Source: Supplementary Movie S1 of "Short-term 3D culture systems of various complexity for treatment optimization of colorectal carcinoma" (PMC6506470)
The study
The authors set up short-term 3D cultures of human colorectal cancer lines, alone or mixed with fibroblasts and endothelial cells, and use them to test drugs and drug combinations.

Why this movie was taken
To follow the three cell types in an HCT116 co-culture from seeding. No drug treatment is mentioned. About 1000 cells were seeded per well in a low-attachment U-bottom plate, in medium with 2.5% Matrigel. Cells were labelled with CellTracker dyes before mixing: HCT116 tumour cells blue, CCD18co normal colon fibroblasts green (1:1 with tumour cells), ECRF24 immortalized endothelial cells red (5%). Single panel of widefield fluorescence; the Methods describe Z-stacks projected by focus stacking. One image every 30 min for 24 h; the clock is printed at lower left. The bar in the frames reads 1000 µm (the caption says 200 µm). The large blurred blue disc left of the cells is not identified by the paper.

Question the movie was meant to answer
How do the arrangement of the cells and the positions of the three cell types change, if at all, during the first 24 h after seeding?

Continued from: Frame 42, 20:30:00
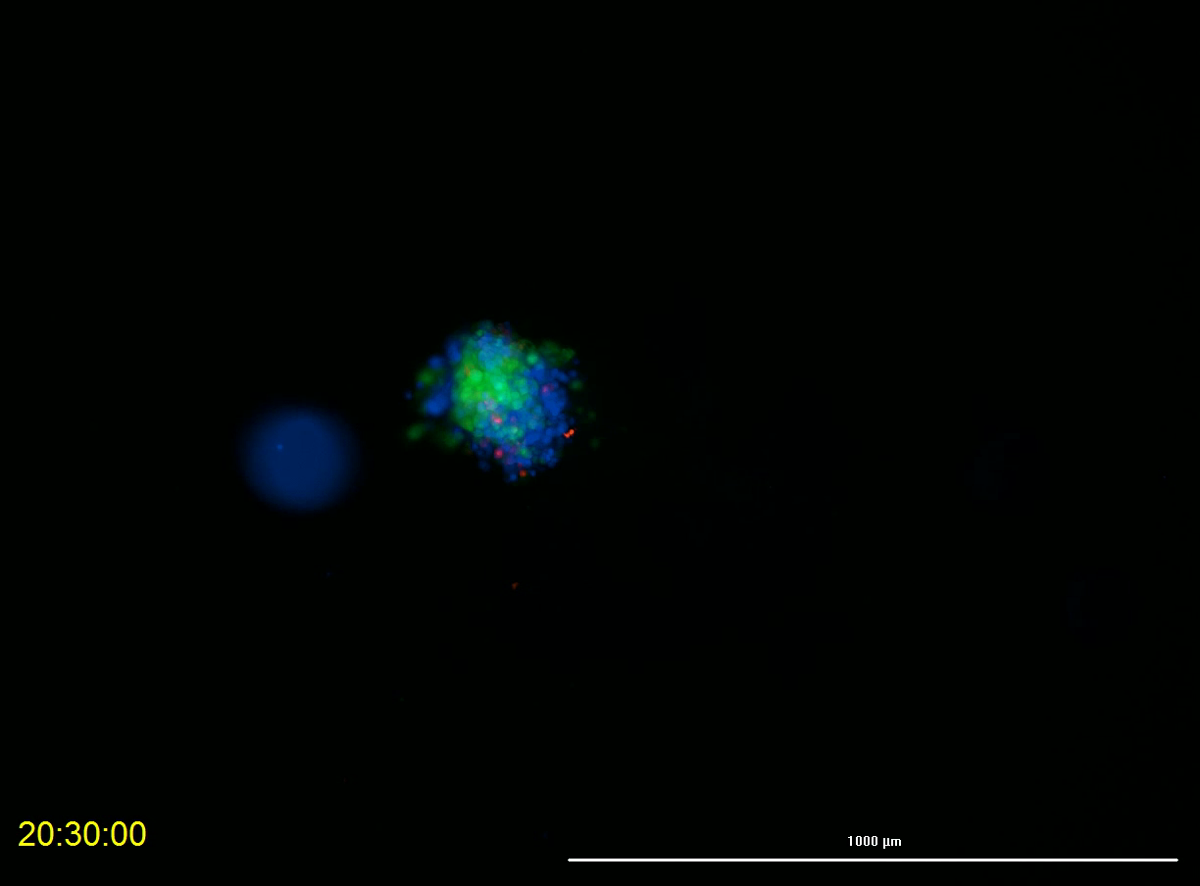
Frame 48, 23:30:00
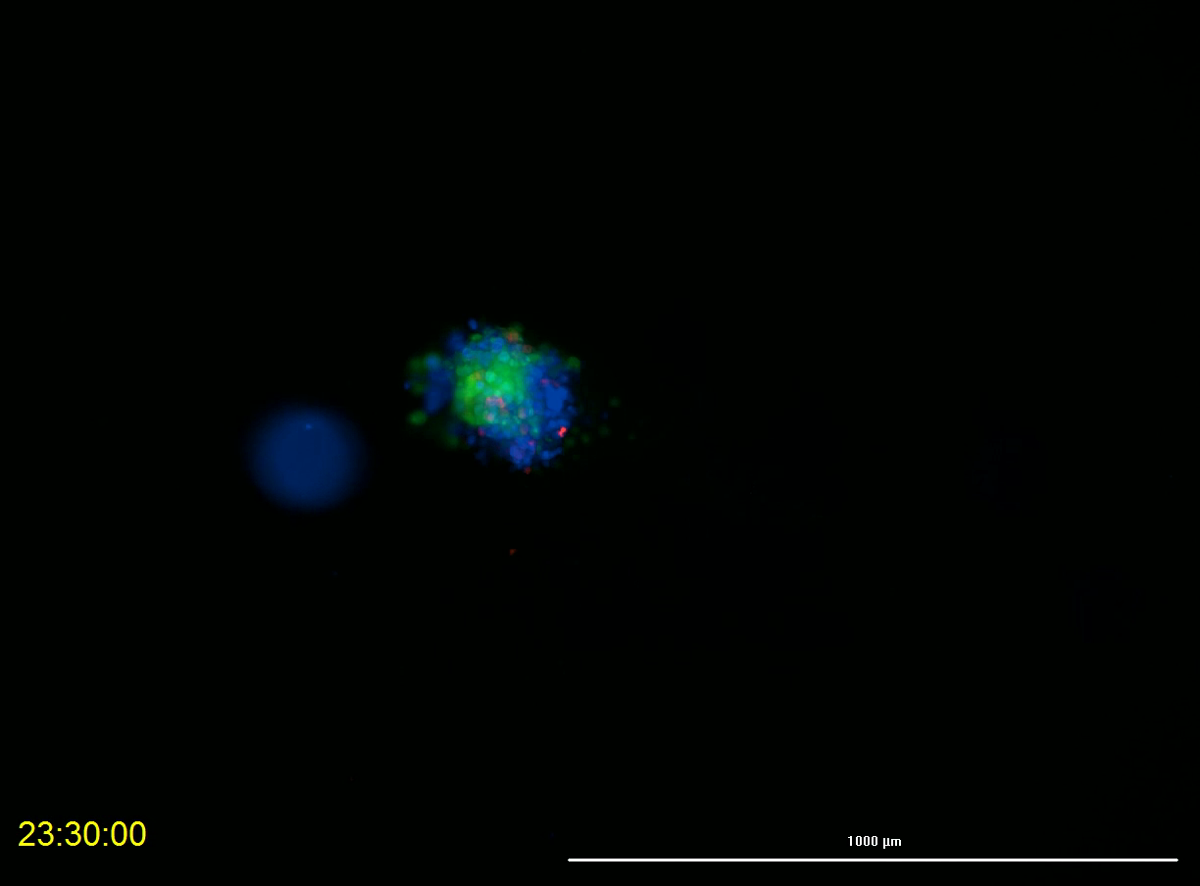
The aggregate holds its shape as a rough, uneven microtissue: it measures about 285 by 250 µm, against 285 by 260 three hours ago. The left flank stops spreading by about 21:00, so contacts probably now resist both further compaction and break-up. Tumour cells still border much of the rim, but dim fibroblasts remain outside them on the left, so there is still no finished shell.

Off the right rim, the faint fibroblast-labelled spots increase from about three to seven or so by 21:30, and by 22:00 several lie 60-75 µm away, the faintest about 95 µm. A few tumour-labelled spots join them late. They may be shed cells or fragments, or weakly attached cells coming into focus or moving outward. The endothelial pair at the lower right turns from lying across the rim to along it and stays attached; other endothelial cells remain scattered without a network.

The aggregate barely moves while the loose endothelial-labelled speck comes about 55 µm nearer, mostly after 22:00, and the tumour-labelled speck on the left moves in by a similar distance, mostly after 21:30. Both speed up as they approach an almost stationary mass, which fits matrix pulling or crawling better than simple settling, though neither is shown.

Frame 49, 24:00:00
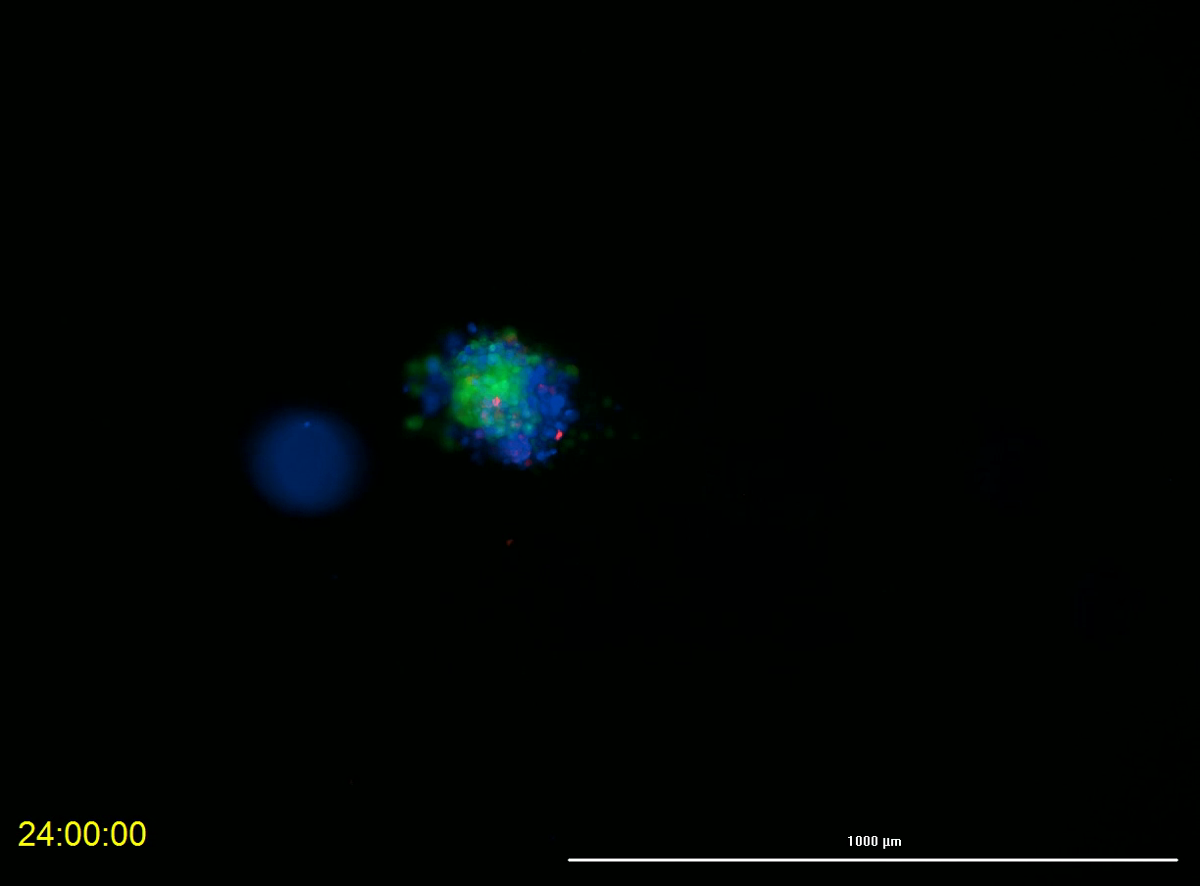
The microtissue barely changes in the last half hour: its width stays near 285 µm and its height falls only from about 250 to 235-240 µm. An endothelial cell on the lower rim moves inward by roughly 10 µm with the nearby tumour cells, so that edge is probably still tightening slightly, although a small turn could look the same. The endothelial pair stays attached. The central endothelial clump briefly brightens into one point, which is within its earlier flicker. The loose endothelial-labelled speck closes by another 15 µm or so.

Over 24 hours, then, the cells went from a loose layer about 800 µm across to a rough, compact body, mostly within the first six hours by folding and lobe fusion. Adhesion and cortical tension probably drove this, helped by the curved well. The fibroblast centre and tumour rim were sharpest at seeding; folding and lobe fusion then brought tumour cells to overlap much of the fibroblast core in projection. Fibroblasts still outside tumour cells on the left, and endothelial cells scattered without a network, show that compaction outpaced sorting; burial limits what can be said about the interior.

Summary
Cells that cannot attach to the plate build a tissue by holding one another, probably through cadherins and cortical tension, while the curved well gathers them. At 0:00 the three cell types formed a loose layer about 800 µm across. By 0:30-1:00 it had drawn into an open network, and by 1:30-2:00 whole lobes had folded inward and narrowed the gaps. At 3:00 a tumour-rich join tore, leaving two lobes linked by a fibroblast bridge, which had shortened and broadened by 4:00. The lobes then fused and rounded, and the longest span fell to about 370 µm by 6:00. Slow consolidation followed, to about 300 µm at 14:30 and 280 µm at 17:30. The left flank moved outward from the core from about 14:30 to 21:00, and at 24:00 the body was rough, about 285 by 240 µm. Sliding, flow and turning may have contributed, because the dyes report cell origin, not force or adhesion. Part of the shrinkage in outline is stacking into depth.

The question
The arrangement changed greatly: a loose layer (0:00) became a folded ring (2:00), two bridged lobes (3:00-4:00) and one compact body (14:30-24:00). The movie shows this clearly. It answers the question about cell-type positions only partly. Fibroblasts were central and tumour cells mostly peripheral at 0:00, as in the paper's SW620 and DLD1 wells. Folding blurred this within the first three hours. Fibroblast-rich and tumour-rich regions then lay side by side, their centres about 80 µm apart at 3:30, and by 11:30 they overlapped in projection, about 25 µm apart. Fibroblasts stay on average deeper from the edge, but tumour signal covers much of the core, and fibroblasts still lie outside tumour cells on the left flank, so no complete shell formed. Endothelial cells went from scattered, mainly near the edge, to a few visible points in the centre and on the rim, without a visible network. Projection hides depth, so sorting inside cannot be excluded.

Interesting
The fibroblast bridge survived while the tumour-rich join opened (2:30-4:00), and no such tear into two lobes is evident in the SW620 and DLD1 wells. Fibroblasts may carry the load early on, but this is one event and the bridge may simply have been thicker; low to moderate confidence. Repeat with varied fibroblast fractions, or with myosin inhibited in fibroblasts only before mixing.

Endothelial dye signal falls early: to about a sixth by 2:00 and a twentieth by 6:00, while tumour signal hardly changes by 2:00 and fibroblast signal falls by about a third. The SW620 and DLD1 wells show the same early fall, so it is reproducible. Exposed edge cells dim too, so burial is not the whole cause, and a loose endothelial-labelled speck keeps its brightness from 2:30 to 24:00, which argues against bleaching later on. Dye loss, damage or death could explain it. Use a genetic label, a death marker and light-sheet imaging or sections.

Late on, the left flank stands farther out and faint spots, mostly fibroblast-labelled, gather off the right rim (a few by 18:30-20:30, more from 21:30). Some fibroblasts may be weakly held, shed or migrating outward, though turning or focus could expose them; low confidence. Meanwhile loose specks on two sides converge on the mass and speed up after about 21:30-22:00, which may mean that cells pull on the dilute Matrigel. Track single cells and matrix beads in 3D beyond 24 hours, with cadherin staining and a viability dye.

